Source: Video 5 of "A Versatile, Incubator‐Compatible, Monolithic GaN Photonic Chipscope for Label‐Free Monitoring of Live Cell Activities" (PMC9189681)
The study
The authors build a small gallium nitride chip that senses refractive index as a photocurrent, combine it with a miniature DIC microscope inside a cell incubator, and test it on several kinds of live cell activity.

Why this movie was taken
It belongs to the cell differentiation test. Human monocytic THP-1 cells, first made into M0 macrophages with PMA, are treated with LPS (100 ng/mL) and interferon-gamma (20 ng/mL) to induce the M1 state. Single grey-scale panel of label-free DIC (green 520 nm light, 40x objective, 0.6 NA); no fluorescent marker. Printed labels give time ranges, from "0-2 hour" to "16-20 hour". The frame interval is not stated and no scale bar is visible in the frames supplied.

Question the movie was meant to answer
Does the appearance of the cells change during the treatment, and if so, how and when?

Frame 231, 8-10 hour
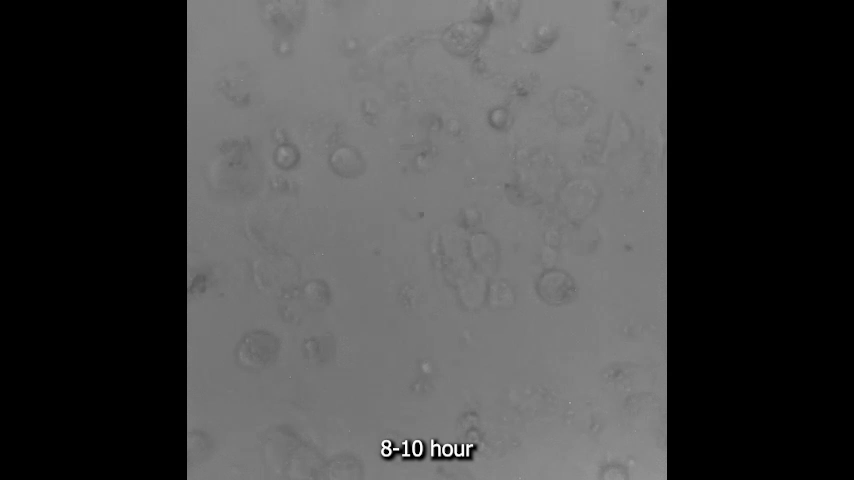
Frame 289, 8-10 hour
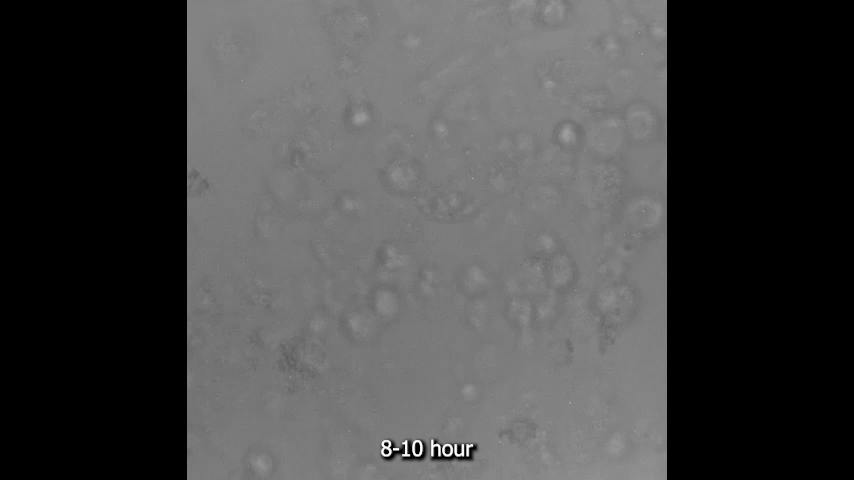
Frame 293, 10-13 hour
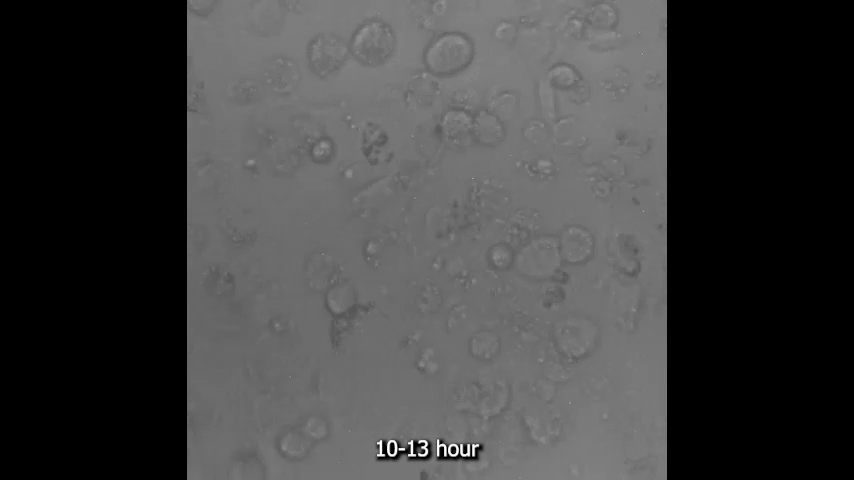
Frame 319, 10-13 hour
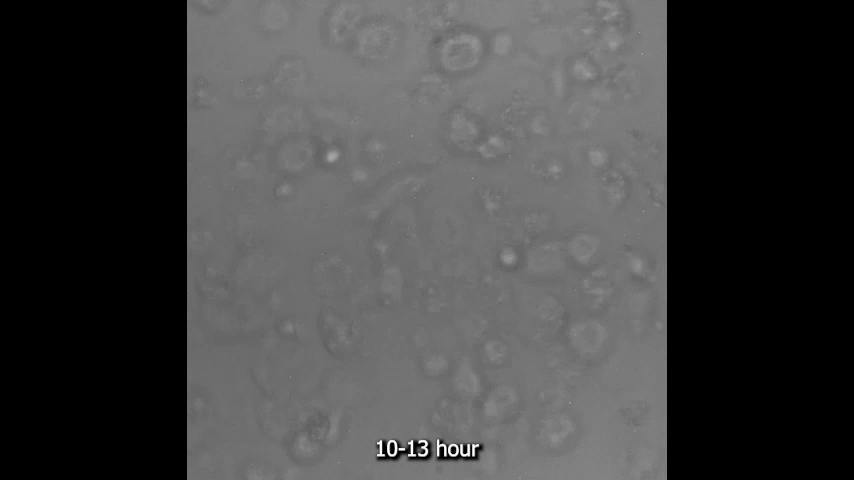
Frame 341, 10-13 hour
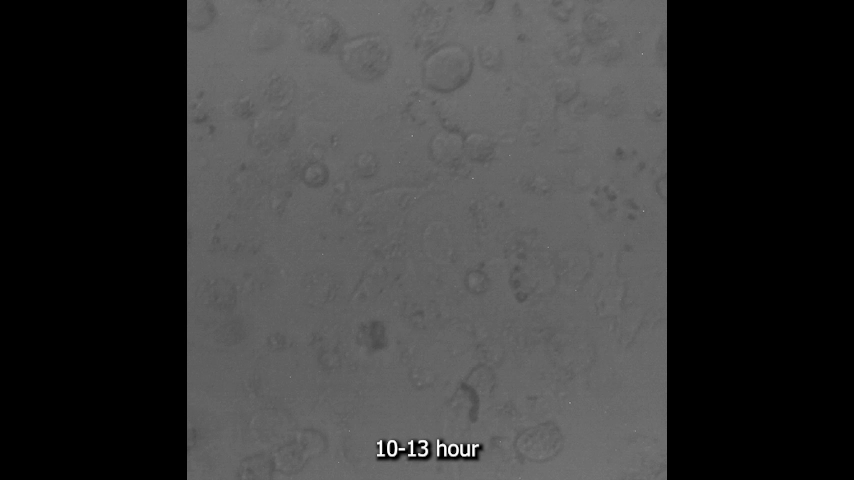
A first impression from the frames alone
Cells can probably be matched across the 8-10 to 10-13 hour jump, contrary to my earlier note. Seen: one common displacement (slightly left and clearly down) carries several landmarks from the end of 8-10 hours to the start of 10-13 hours. These are the row of small dense round cell, smooth pale cell and round cell on the right, the touching round pair at lower left, the round cell left of centre with a granular cell against it, and the thin pale band near the top. Inference: much of the field is the same patch of cells, so individual histories may run from 2-8 to 16-20 hours, with only the 0-2 to 2-8 hour jump unmatched. That would turn a population comparison into single-cell tracking and correct my statement that no secure match was possible. I judged this by eye on contact sheets.

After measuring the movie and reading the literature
Same cells seen across the movie's jump
The sudden scene change between the 8-10 and 10-13 hour parts of this macrophage movie is a sideways shift over the same patch of cells, so about a third of the detected spots can be matched across it, but following single cells through the whole treatment was not achieved.

Video 5 shows THP-1 macrophages during LPS and interferon-gamma treatment. The scene changes abruptly between the 8-10 and 10-13 hour labels. The first reader proposed that the same cells are there, displaced. They are, but two limits come first: stage logs, which would show the cause of the shift, are unavailable, and tracking single cells to the end was tried and failed in 0 of 46 and 0 of 47 patches.

All five frame pairs tested give one shift, about 65 pixels left and 121 down. Their correlation, 0.34-0.41 in band-passed images, exceeds mirrored, rotated and unrelated fields (maximum 0.147) and 30 frames of another movie (0.151). Seven of eight sub-field tests find the same shift independently. Dust or compression would stay at zero shift.

The match is of a field, not of every cell. Eight of 28 detected spots coincide within 9 pixels, and none of 1,611 other offsets did as well. Patch tests match 12 of 31 and 10 of 36. Settled round cells match by eye; some bright or granular cells have no partner. Frame 291 itself matches poorly.

Bright blurred cells become sharply outlined at this boundary while staying in place relative to each other. It is my inference that this is focus, and that a texture difference across the boundary should not be read as a differentiation step.

The reader also thought that only the 0-2 to 2-8 hour jump was unmatched. Of 130 short steps through the movie, 129 register beyond the strictest null, and the failing one is that jump. A candidate shift of (17, 257) pixels recurs in all nine boundary pairs, but half-field and gradient tests do not confirm it and patch matches are few. I call it likely, not shown.

From the 2-8 hour segment onward the chained path keeps about 36% of the starting area in view at the end, although direct registration of such distant frames is at null level. Manual tracking of settled cells over hours may be possible; continuous single-cell histories are not demonstrated.

Figure 6g reports averages of 20-30 cells, and neither the text passages nor the supplement passages I read describe repositioning or tracking. Recovering a relocated field from image content is routine: PMC11355451 does it and warns that registration did not amount to tracking. The finding is a sound technical correction for anyone reanalysing this movie, not a new biological result.

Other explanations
1. Different area with chance resemblance: 0.01. Against: peak beyond all nulls, same shift in 7 of 8 sub-fields.
2. Fixed dust, shading or codec carry-over: under 0.01. Those give zero shift.
3. Collective slide of cells or slow drift during missing time, not a stage move: about 0.1-0.2, not separable by pixels. For: Video 4 drifts by about 30 px per kept step for part of its length. Against: rigid shift over four quadrants with a focus change. Stage logs are the needed test and cannot be run here.
4. The field matches but single-cell histories over many hours are not recoverable: about 0.6. For: 0 of 46 and 0 of 47 tracker survivors, about two thirds of spots unmatched at the jump. Against: the tracker is crude and settled round cells are matched by eye.

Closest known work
Nearest opened: PMC11355451 (passages), fiducial-free alignment of time-lapses whose stage is relocated between observations. Same: a strong lateral displacement over the same cells recovered from image content; its authors say it worked for registration and not for tracking individual components. Differs: other cells and instrument, scheduled relocation with refocusing. Left as new: only that this particular movie can be re-registered at this jump.
PMC13251996 (search entry only, not opened): benchmark for low-frame-rate cell tracking; related problem.
PMC9189681 (source, passages read): population averages.
No paper re-registering this movie appeared in 4 searches.

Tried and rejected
I first read the 0-2 to 2-8 hour jump as matched (probability 0.9); the unrelated-movie null, half-field and corrected patch tests weakened this. An earlier patch test there used an offset of 230 rather than 257 px and was replaced. Forward-and-back tracking across the single jump has no power: wrong offsets return 16-32 patches against 22 for the true one. Median local NCC of patches has no power (0.51 against a random maximum of 0.53). Direct registration of distant frames is at null level, so the 36% overlap rests on chained steps. The mirrored null was too lenient for the gradient feature (0.209 against 0.288), so I replaced my first Video 4 figure of 295 of 303 by 278 of 303. Checks returned nothing. Label-change detection in Video 4 was unreliable.

